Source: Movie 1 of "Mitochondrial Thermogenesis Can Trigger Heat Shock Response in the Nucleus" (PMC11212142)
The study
The authors treat cultured mammalian cells with FCCP, a protonophore that lets protons into the mitochondrial matrix and uncouples respiration, and ask whether heat made in mitochondria affects heat-sensitive proteins elsewhere in the cell.

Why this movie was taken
To follow HSF1 live while FCCP is added and removed. U2OS cells stably express HSF1-EGFP (green; shows where HSF1, a nuclear heat-sensitive transcription factor, is located). Real-time confocal imaging at 37 °C, single panel. Stated schedule: 0-10 min normal growth medium, 10-40 min medium with FCCP (100 µM), 40-120 min normal growth medium. The printed clock runs from 0 to about 2 h 17 min, longer than the stated 120 min, so the exact clock times of the medium changes are unsure. 258 frames, on average about 32 s apart. Scale bar 10 µm.

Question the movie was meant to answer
Does the distribution of HSF1-EGFP change during the medium changes, and if so, where, when and for how long?

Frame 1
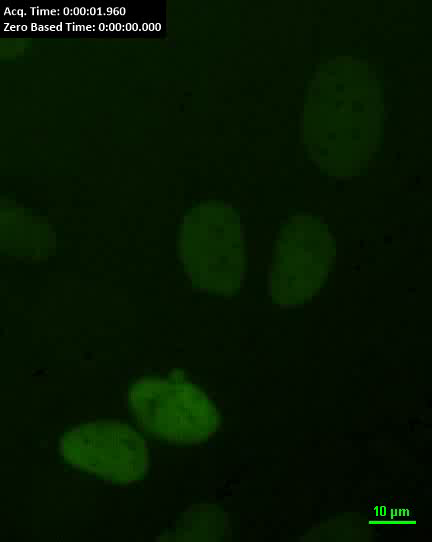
These U2OS cells keep HSF1, the master regulator of the heat-shock response, in reserve. Other work shows that in unstressed cells HSF1 is largely monomeric and restrained by chaperones such as HSP70 and HSP90. Heat or misfolded protein lets it trimerize, bind heat-shock elements and drive chaperone genes. In human cells, it also gathers on pericentromeric satellite III repeats as nuclear stress bodies, so clustering of HSF1-EGFP can serve as a live readout of stress.

FCCP will carry protons into the mitochondrial matrix, so respiration runs without making ATP and the gradient's energy is released as heat. The experiment asks whether that reaches HSF1 in the nucleus while the medium stays at 37 °C. FCCP also lowers ATP and can acidify the cytosol, so an HSF1 response alone would not prove heating.

For now the cells look unstimulated, as expected in normal medium: HSF1-EGFP fills each oval nucleus diffusely, with no bright foci, and the cytoplasm is near background. The small dim patches inside are probably nucleoli, which exclude HSF1. The adjacent pair of nuclei is much brighter than the others, probably through higher transgene expression, and one carries a small bleb or attached micronucleus, common in this aneuploid cancer line.

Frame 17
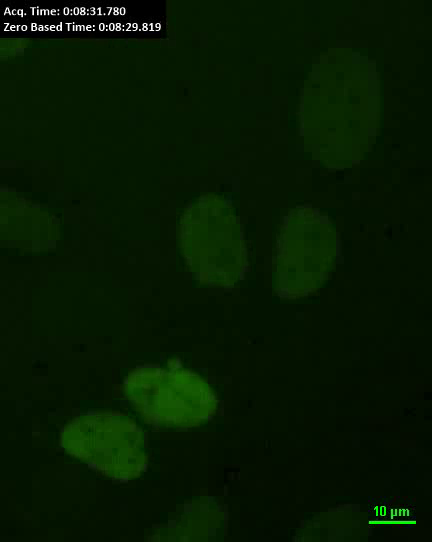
HSF1 stays in its resting distribution through these eight and a half minutes of normal medium. HSF1-EGFP remains diffuse in every nucleus, with no foci forming and no shift between nucleus and cytoplasm, even in the brightest pair, where clustering should be easiest to see. This is a useful control: repeated laser exposure and the 37 °C stage have not triggered nuclear stress bodies so far, and high expression alone has not driven HSF1 to aggregate. In heat-shocked human cells, HSF1 foci can appear within minutes, so a stressful baseline would probably have shown itself by now.

The nucleus with the bleb keeps it, and a thin dark line crossing that nucleus persists, probably a fold in the nuclear envelope that excludes HSF1. Overall signal rises and falls together with the background, so it does not report a change in HSF1 amount. By the stated schedule FCCP has not yet arrived.

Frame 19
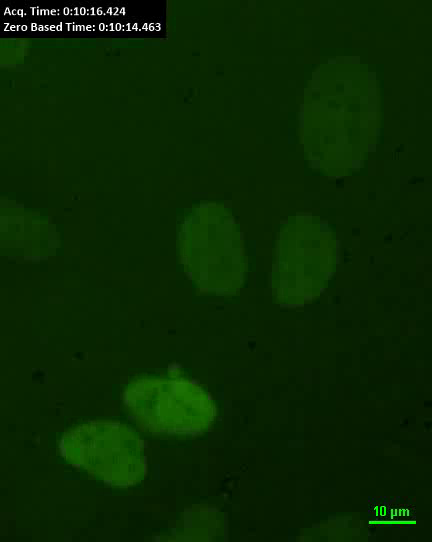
HSF1 is still in its resting state: HSF1-EGFP remains diffuse in every nucleus, with no foci and no visible move into the cytoplasm. FCCP has probably just arrived, though. Imaging paused for about 75 s instead of the usual 30 s, and when it resumed all the nuclei had shifted together by one to two micrometres, as expected if the dish was disturbed by a medium change near the scheduled 10 min. The brighter signal, strongest just after the pause, also covers cell-free areas, so it reflects medium or focus rather than more HSF1.

If FCCP is in, the mitochondria should already be uncoupling, since protonophores generally collapse the proton gradient within seconds to minutes. HSF1 would then lag behind this step. Clustering probably requires heat or misfolded protein to build up, chaperones to release HSF1, and trimers to gather on DNA. The unchanged nuclei also suggest that handling alone has caused no immediate clustering.

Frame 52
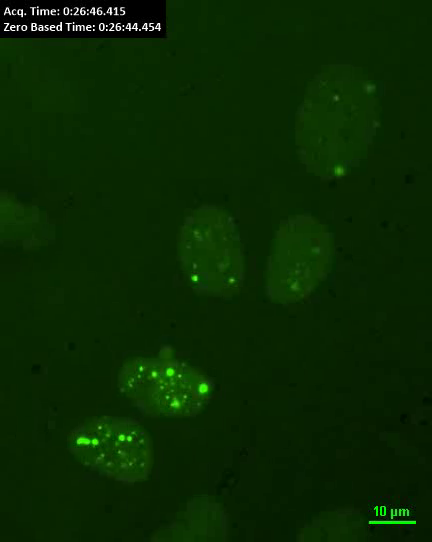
HSF1 has switched into its stress-responding state: every clearly imaged nucleus now holds HSF1-EGFP foci, consistent with nuclear stress bodies. HSF1 was still diffuse at 13:46; a first focus is visible in the brightest nucleus at 14:16 and several in its neighbour by about 15 minutes, so clustering began about five minutes after FCCP probably arrived. The dimmer nuclei followed at about 18, 19 and 23 minutes with fewer, weaker foci. High HSF1 concentration probably speeds assembly, but it is not the only factor: the uppermost nucleus, the dimmest of the five, formed foci before the brighter right-hand member of the dimmer pair.

The first foci stay in place and grow, and neighbours in one nucleus nearly fuse, as expected if trimers accumulate on fixed loci such as satellite III repeats. Many smaller foci appear later, perhaps at other HSF1-binding sites. The nucleoplasm of the lower bright nucleus loses about a third of its signal meanwhile, far more than the slight background dimming, so foci probably draw on existing HSF1. The bleb stays diffuse, perhaps lacking suitable DNA.

This timing fits FCCP-induced stress, but cannot separate heat from ATP loss or acidification.

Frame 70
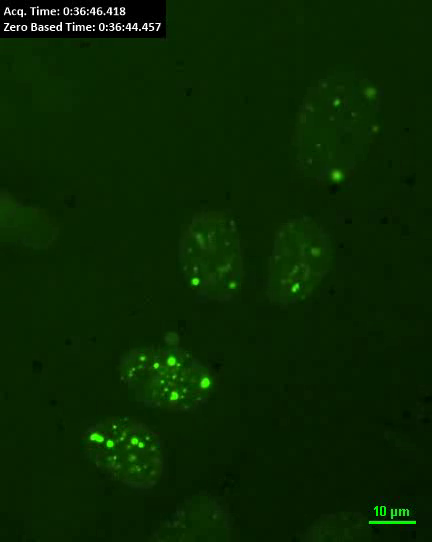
HSF1 keeps moving from the nucleoplasm into foci, with no sign of adaptation while FCCP should still be present. The dimmer nuclei are catching up: their existing foci brighten, and more small ones appear from about 30 minutes, even in the partly out-of-focus nucleus at the bottom edge. In the brightest pair the big foci keep their relative positions and grow only slightly, suggesting that a limited set of sites, perhaps satellite III repeats, was occupied early.

Most nuclei have also contracted. The dimmer pair and the lower bright nucleus are now roughly 12 to 16% smaller in cross-section than when FCCP arrived. ATP depletion is known to compact chromatin rapidly and reversibly in HeLa cells (PMC3694102), so energy loss could explain this, though ion or pH shifts could too. A smaller nucleus should concentrate free HSF1, so the dimming nucleoplasm is not simple dilution.

The bleb remains diffuse and visible while much of the adjacent nucleoplasm dims to a similar or lower level, so bleaching alone cannot easily explain the loss. A gap has also opened between bleb and nucleus, making a separate micronucleus more likely than an open bleb.

Sustained foci fit continuing stress, but still do not identify heat as the cause.

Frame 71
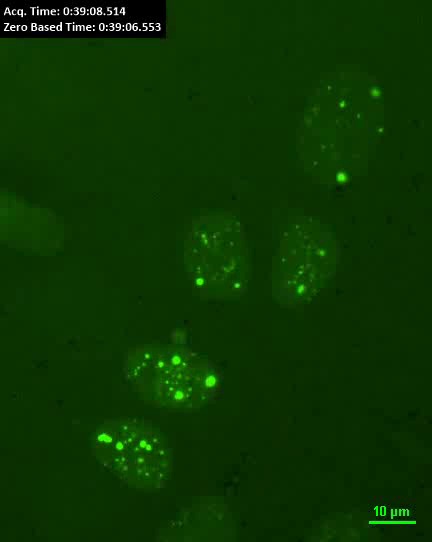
HSF1 stays in its stress-responding state: every focus large enough to follow from the last frame is still there, and the largest ones in the brightest pair keep their size and arrangement. FCCP has probably just been removed, though. Imaging paused for more than two minutes, from 36:46 to 39:08, instead of the usual 30 seconds. When it resumed, the nuclei had all shifted the same way by 1 to 1.5 micrometres and the cell-free background had brightened, just as at the first medium change. The washout scheduled for 40 min therefore probably took place during this pause.

The small foci look crisper in the dimmer nuclei, and the nucleoplasm looks slightly brighter. Refocusing and the raised background can explain both, so neither shows new assembly or HSF1 release.

If FCCP is out, any excess heat should dissipate quickly, while the proton gradient and ATP probably need longer. Foci that outlast the change would fit a disassembly step that takes time: purified HSP70-family chaperones with a J-domain partner use ATP to strip HSF1 trimers from DNA (PMC7360973), and in the cell they may first be occupied by misfolded protein.

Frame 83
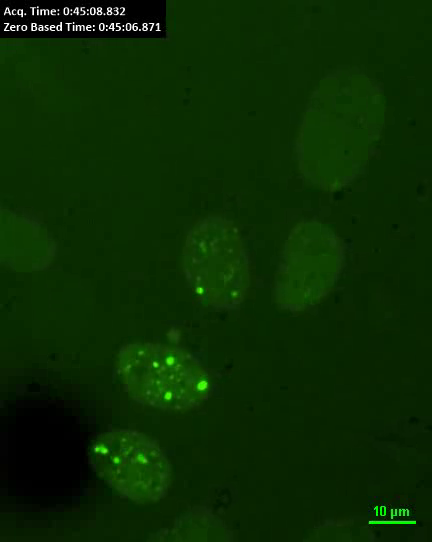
HSF1 is now leaving its stress foci and returning to the nucleoplasm, so recovery has begun within a few minutes of the probable washout. In the uppermost nucleus, foci fade progressively from about 41 minutes and are almost gone by 45, while the nucleoplasm becomes brighter and more even. HSF1 is therefore probably redistributing rather than being degraded. The nuclear outline stays clear, so defocus is an unlikely explanation. The nuclei that contracted under FCCP are also widening again, so nuclear size and HSF1 localization start to recover together.

Cells recover at different rates: the right-hand nucleus of the dimmer pair has lost nearly all its foci, while its neighbour keeps several. In the brightest pair, small foci blur into the nucleoplasm and large ones shrink but persist, as expected if larger accumulations take longer to empty. Differences in chaperone capacity, mitochondrial recovery or how fast FCCP leaves each cell may also contribute.

Such rapid reversal argues against irreversible HSF1 aggregation and suggests that foci need continuing stress. Heat loss, ATP recovery and pH recovery could each drive it.

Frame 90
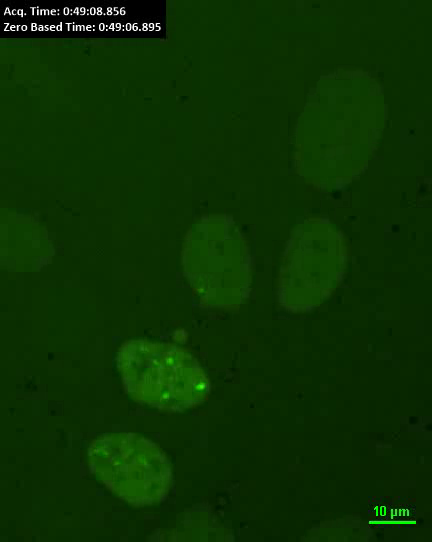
HSF1 is now emptying out of its foci and refilling the nucleoplasm, about ten to twelve minutes after the probable washout. Small foci go first, mostly blending away by about 47 minutes, while large ones shrink in place without scattering or merging, as expected if HSF1 leaves fixed binding sites. The dimmer nuclei are almost back to rest, with one faint focus left in the left-hand member of the pair. Nucleoplasm in the brightest pair now clearly outshines the micronucleus, whose own signal has hardly changed, supporting redistribution over new synthesis or a focus shift.

The brightest nuclei, first to respond, are last to clear. The lower keeps only faint remnants while its brighter neighbour keeps several distinct foci, so amount of HSF1 may matter. It cannot be the whole story: the two dimmer nuclei began equally bright, yet the right-hand one cleared minutes earlier.

Heat itself should dissipate much faster than this, so the minutes-long release probably reflects slower steps, such as FCCP leaving the cells, ATP recovery, or ATP-dependent HSP70 stripping HSF1 from DNA.

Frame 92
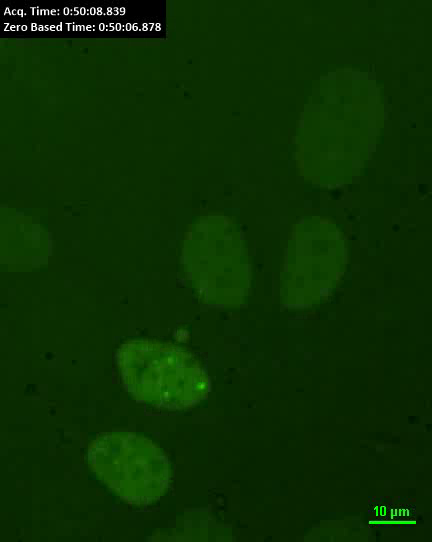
HSF1 has nearly finished leaving its foci in the lower bright nucleus. The faint remnants still visible at 49:08 blend into the nucleoplasm within about 30 seconds, leaving at most weak specks by 50:08. The whole image dims briefly midway, but when brightness returns the foci do not. The last focus in the dimmer pair also fades to a trace. A small focus shift or video compression could exaggerate the abruptness, although the nuclear outlines stay similar.

The neighbouring bright nucleus lags: its three main foci weaken in place, and the one at the nuclear edge stays the strongest. These foci share one nucleoplasm, so chaperone supply or ATP recovery alone would not easily explain the difference. The edge site probably began with more HSF1, or its DNA offers more binding sites and retains trimers longer.

The released HSF1 shows no visible move into the cytoplasm. Its location is returning to rest, but diffuse signal cannot show whether the trimers have become monomers or transcription has stopped.

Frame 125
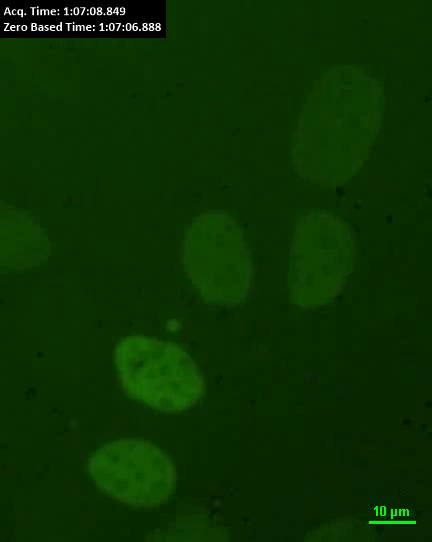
HSF1 has now left its last visible stress foci, completing the return to its resting distribution about 22 to 24 minutes after the probable washout. In the lagging bright nucleus, the inner foci are barely visible by 52:38. The edge focus, still strong at 50:08, dims in place to a weak spot by 55:38, a trace by 58:38, and is gone by about 61 minutes. This gradual fading fits trimers leaving a site that held more HSF1 or held it longer.

The nucleoplasm then stays diffuse and bright through 67 minutes in both bright nuclei, with only nucleoli and the old fold-like gap excluded, and no foci return in this field. The dimmer pair has regained and slightly passed its original cross-section, so the FCCP contraction was reversible, and smooth outlines give no obvious sign of dying cells. The micronucleus moves further from its nucleus, and the signal between them falls to near background, which supports two separate bodies.

The full cycle ties clustering to FCCP exposure. But because heat, ATP and pH would all recover after washout, reversibility cannot tell which one HSF1 followed.

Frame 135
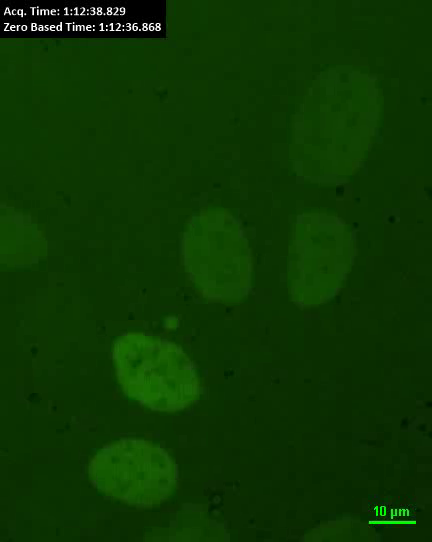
HSF1 stays in its recovered, diffuse state, with no foci returning in any nucleus through 72:38, more than half an hour after the probable washout. HSF1-EGFP still fills the nucleoplasm around the nucleoli, and the micronucleus remains dimmer than the bright nucleus beside it, so HSF1 shows no sign of draining back into binding sites.

This quiet period has now lasted about 11 minutes, roughly twice as long as the first foci took to appear after FCCP probably arrived. If enough FCCP or misfolded protein remained to restart clustering, new foci would probably have formed by now. Newly made chaperones may also be helping to restrain HSF1, but this movie does not measure them.

The nucleus next to the micronucleus shifts by up to about one micrometre while the bright nucleus below it barely moves, probably normal cell movement. Stable localization supports lasting recovery, but does not show that mitochondria or transcription are fully back to baseline.

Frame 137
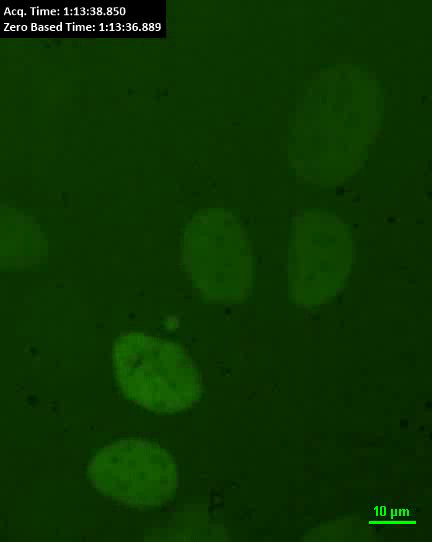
HSF1 did not visibly change over this minute: HSF1-EGFP stays diffuse in every nucleus, with no foci returning, including at the nuclear edge where the last one cleared. The brief dimming halfway through affects nuclei and cell-free areas together and then reverses, so it does not report HSF1 leaving or being degraded.

Recovery therefore still holds about 35 minutes after the probable washout. Diffuse signal does not mean HSF1 is idle, because individual molecules probably keep moving through the nucleoplasm and binding DNA briefly, too fast and too sparsely to see at one image every 30 seconds. What has ended is the visible accumulation at particular sites.

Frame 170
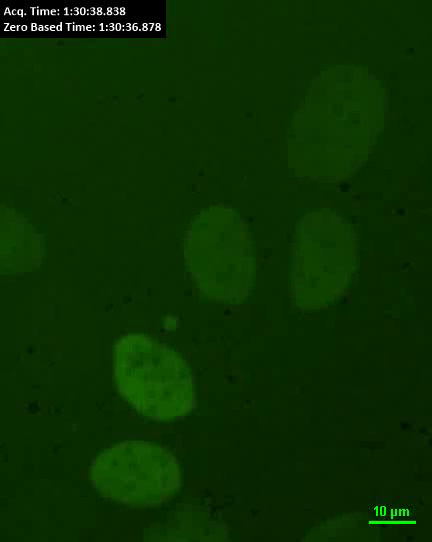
HSF1 stays in its recovered, diffuse state through 90 minutes: HSF1-EGFP fills the nucleoplasm of every nucleus and no foci return. Recovery has now been free of visible foci for about 30 minutes, as long as the FCCP exposure itself. The cells have also been imaged about six times as often as when the first foci formed near 14 minutes, so accumulated light damage is an unlikely cause of that clustering. Chaperones made during the stress could be masking mild damage, though, and they are not measured here.

The bright nucleus beside the micronucleus gradually turns clockwise by about 10 degrees and its right side draws in, while the micronucleus hardly moves. This strengthens the view that the micronucleus is a separate body rather than an open bleb. Cytoskeletal forces on the nuclear envelope probably drive the turn. The fold-like gap looks broader and less line-like by the end, perhaps because the nucleus now presents a different optical section, and not because HSF1 has moved.

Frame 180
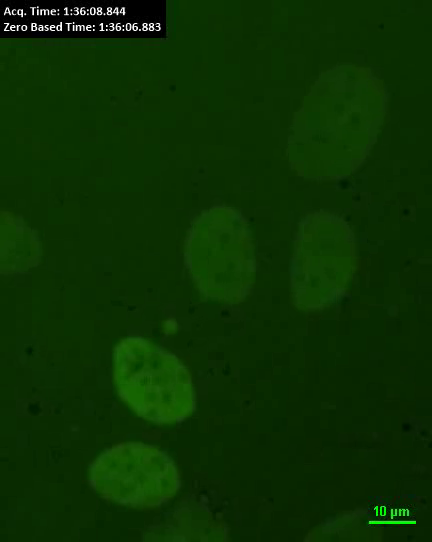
HSF1 did not visibly change over these five and a half minutes: HSF1-EGFP stays diffuse in every nucleus, and no foci return. Recovery has now been free of visible foci for about 35 minutes, so HSF1 shows no sign of a second wave of clustering nearly an hour after the probable washout. The dark patches in the bright nuclei remain places HSF1 does not fill, probably nucleoli or other chromatin-poor regions, rather than sites where it has been lost.

The bright nucleus and its micronucleus now drift the same way by a little under one micrometre, while most other nuclei move less. The micronucleus keeps its gap from the nucleus and stays dimmer. Moving together fits two separate bodies carried in the same cell's cytoplasm, probably by cytoskeletal forces, whereas the earlier turning moved mainly the nucleus. This is ordinary nuclear movement, with no obvious link to the stress response.

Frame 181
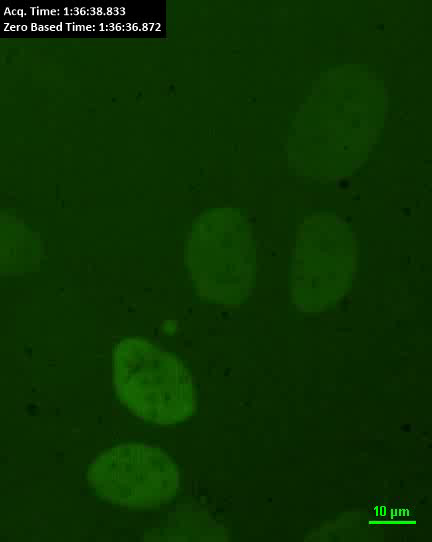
HSF1 did not visibly change over these 30 seconds. HSF1-EGFP stays diffuse in every nucleus, no foci form, and the micronucleus remains separate and dimmer than the bright nucleus beside it. An interval this short can still be informative, because during recovery some foci faded about this quickly, so nothing comparable is happening to HSF1 now. The recovered state is probably a steady balance in which chaperones restrain HSF1 while individual molecules keep moving and binding DNA only briefly, although the movie cannot resolve that exchange.

Some small dark patches in the bright nuclei look fainter, but image compression softens the fine texture here, so this is not evidence that HSF1 has entered nucleoli or other regions it normally leaves unfilled.

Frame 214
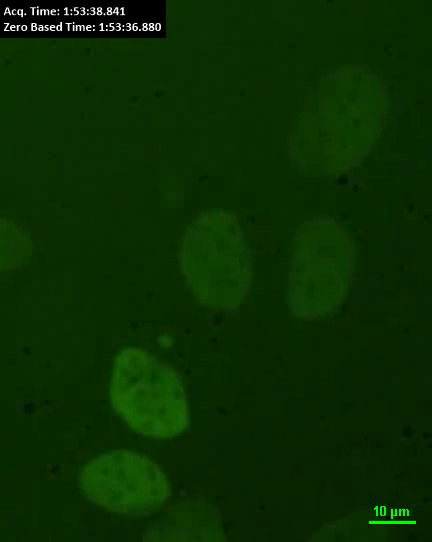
HSF1 stays in its recovered, diffuse state for another 17 minutes: HSF1-EGFP fills the nucleoplasm of every nucleus and no foci return, including at the edge of the bright nucleus where the last one cleared. Visible foci have now been absent for over 50 minutes, longer than the whole FCCP exposure, so whatever drove clustering has not built up again. HSP70 made during stress restrains HSF1 for hours in other work and could contribute here, but it is not measured. The dark patches in the bright nuclei are distinct again, supporting the earlier view that HSF1 had not entered nucleoli.

The bright nucleus and its micronucleus drift the same way by about three micrometres, the lower bright nucleus by slightly less, and the uppermost nucleus hardly moves. This unequal movement points to the cells rather than the stage, so they probably remain motile after recovery.

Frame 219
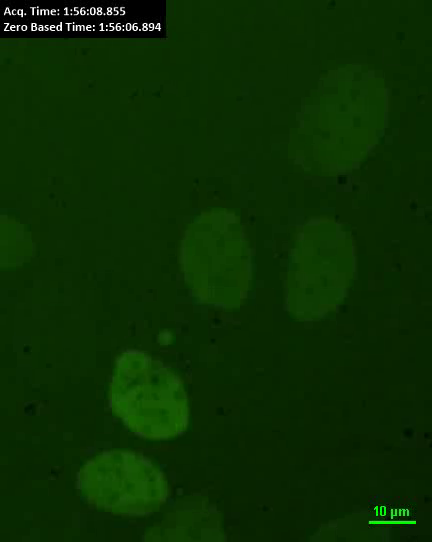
HSF1 did not visibly change over these two and a half minutes. HSF1-EGFP stays diffuse in every nucleus, and no foci form in the bright pair, where they appeared first under FCCP. The nucleoplasm looks smoother by the end, but compression softens the texture, so this does not show HSF1 spreading further or entering nucleoli. More than 75 minutes after the probable washout, HSF1 therefore still shows no sign of renewed clustering.

The micronucleus moves away from its bright nucleus by a little under one micrometre, mostly in the first minute, while the nucleus barely moves. Until now the two had recently drifted together, so this small separation adds to the evidence that they are distinct bodies, probably pushed or pulled separately by the cytoskeleton. The micronucleus stays dimmer than the nucleus, so its HSF1 pool shows no sign of equalizing with the main one. Nothing links this movement to the stress response.

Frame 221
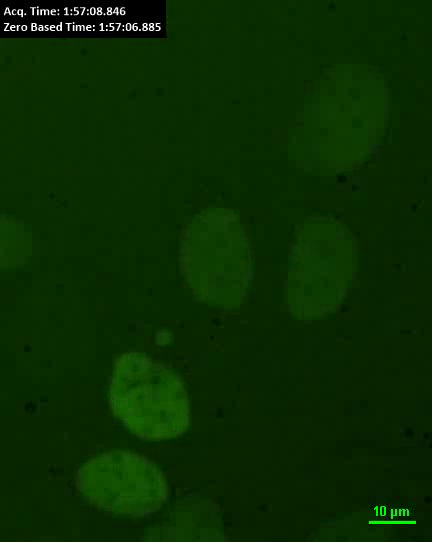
HSF1 did not visibly change over this minute: HSF1-EGFP stays diffuse in every nucleus, and no foci form, so the recovered state holds nearly 80 minutes after the probable washout. In the bright nucleus beside the micronucleus, small dark patches in the narrow end near the fold-like gap look slightly different. These are places HSF1 does not fill, probably nucleoli or folds shifting within the optical section, rather than new binding sites, which would appear as bright spots.

The micronucleus moves sideways by about half a micrometre, while the bright nucleus stays almost in place. This is close to the limit of what can be measured here, but it fits the earlier view of a separate body carried through the cytoplasm. It remains dimmer than the nucleus, so its HSF1 pool still shows no sign of equalizing.

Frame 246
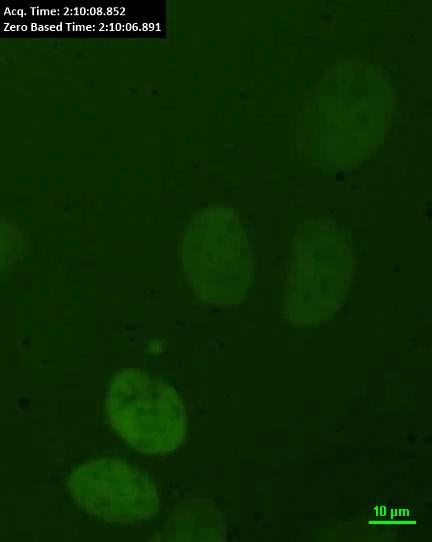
HSF1 stays in its recovered, diffuse state for another 13 minutes. HSF1-EGFP fills the nucleoplasm of every nucleus and no foci form, including in the bright pair that responded first. The clock has passed the stated 120 minutes. Visible foci have now been absent for nearly 70 minutes, more than twice the FCCP exposure, so clustering was a single, reversible episode so far. Whether transcription and the chaperone pool are also back to baseline remains unmeasured.

The bright nucleus beside the micronucleus gradually smooths its outline: the narrow end broadens and the notch below it flattens, while the fold-like gap remains as dark patches. Cytoskeletal forces relaxing on the envelope, or a slight turn of the nucleus, could explain this. The nucleus and micronucleus drift together by about three micrometres, the lower bright nucleus by slightly less, and the dimmer nuclei mostly less, as expected for motile cells rather than stage movement. The micronucleus looks slightly smaller, probably because it has shifted within the optical section.

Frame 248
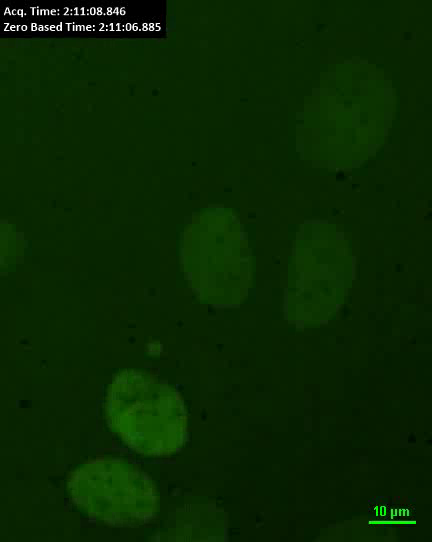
HSF1 did not visibly change over this minute. HSF1-EGFP stays diffuse in every nucleus and no foci form, so the recovered state holds more than 90 minutes after the probable washout. The signal dips midway in nuclei and cell-free areas alike and then partly returns, so it does not report HSF1 loss. The dark patches in the bright nucleus beside the micronucleus look softer by the end, but compression blurs them, so HSF1 has not clearly entered those regions.

HSF1 also remains nuclear, with the cytoplasm still near background. Across the movie, then, the visible response to FCCP was a rearrangement within the nucleus, not import from the cytoplasm. This fits a resting pool kept nuclear, probably by continuing import, and close to its DNA targets. The nucleus and micronucleus shift by less than half a micrometre, too little to interpret.

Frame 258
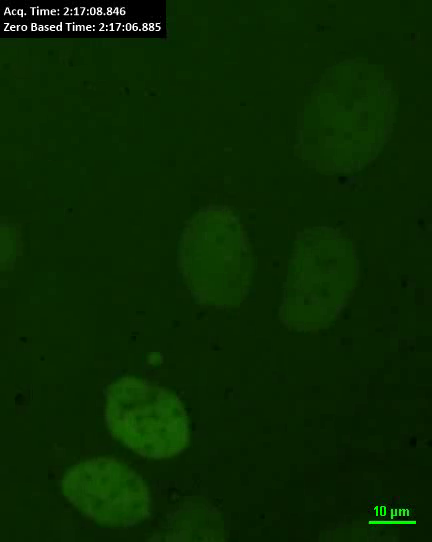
HSF1 ends the movie in its recovered, diffuse state: HSF1-EGFP fills the nucleoplasm of every nucleus and no foci form in these last six minutes. Visible foci have now been absent for about 76 minutes. Across the movie, HSF1 clustered about five minutes after the probable FCCP addition, kept accumulating while FCCP was probably present, began dispersing within minutes of the probable washout, and cleared by about 61 minutes. The nuclei contracted and re-expanded over the same cycle. Clustering therefore depended on continuing stress, but separating heat from ATP loss or acidification needs direct temperature, ATP and pH measurements.

The cells still move. The micronucleus drifts about two micrometres toward its bright nucleus, which moves only about one micrometre the same way, while the lower bright nucleus slides sideways by a little over one. A shallow notch returns beside the bright nucleus's narrow end, so its earlier smoothing was not lasting; cytoskeletal forces probably keep reshaping it, without visibly changing HSF1.

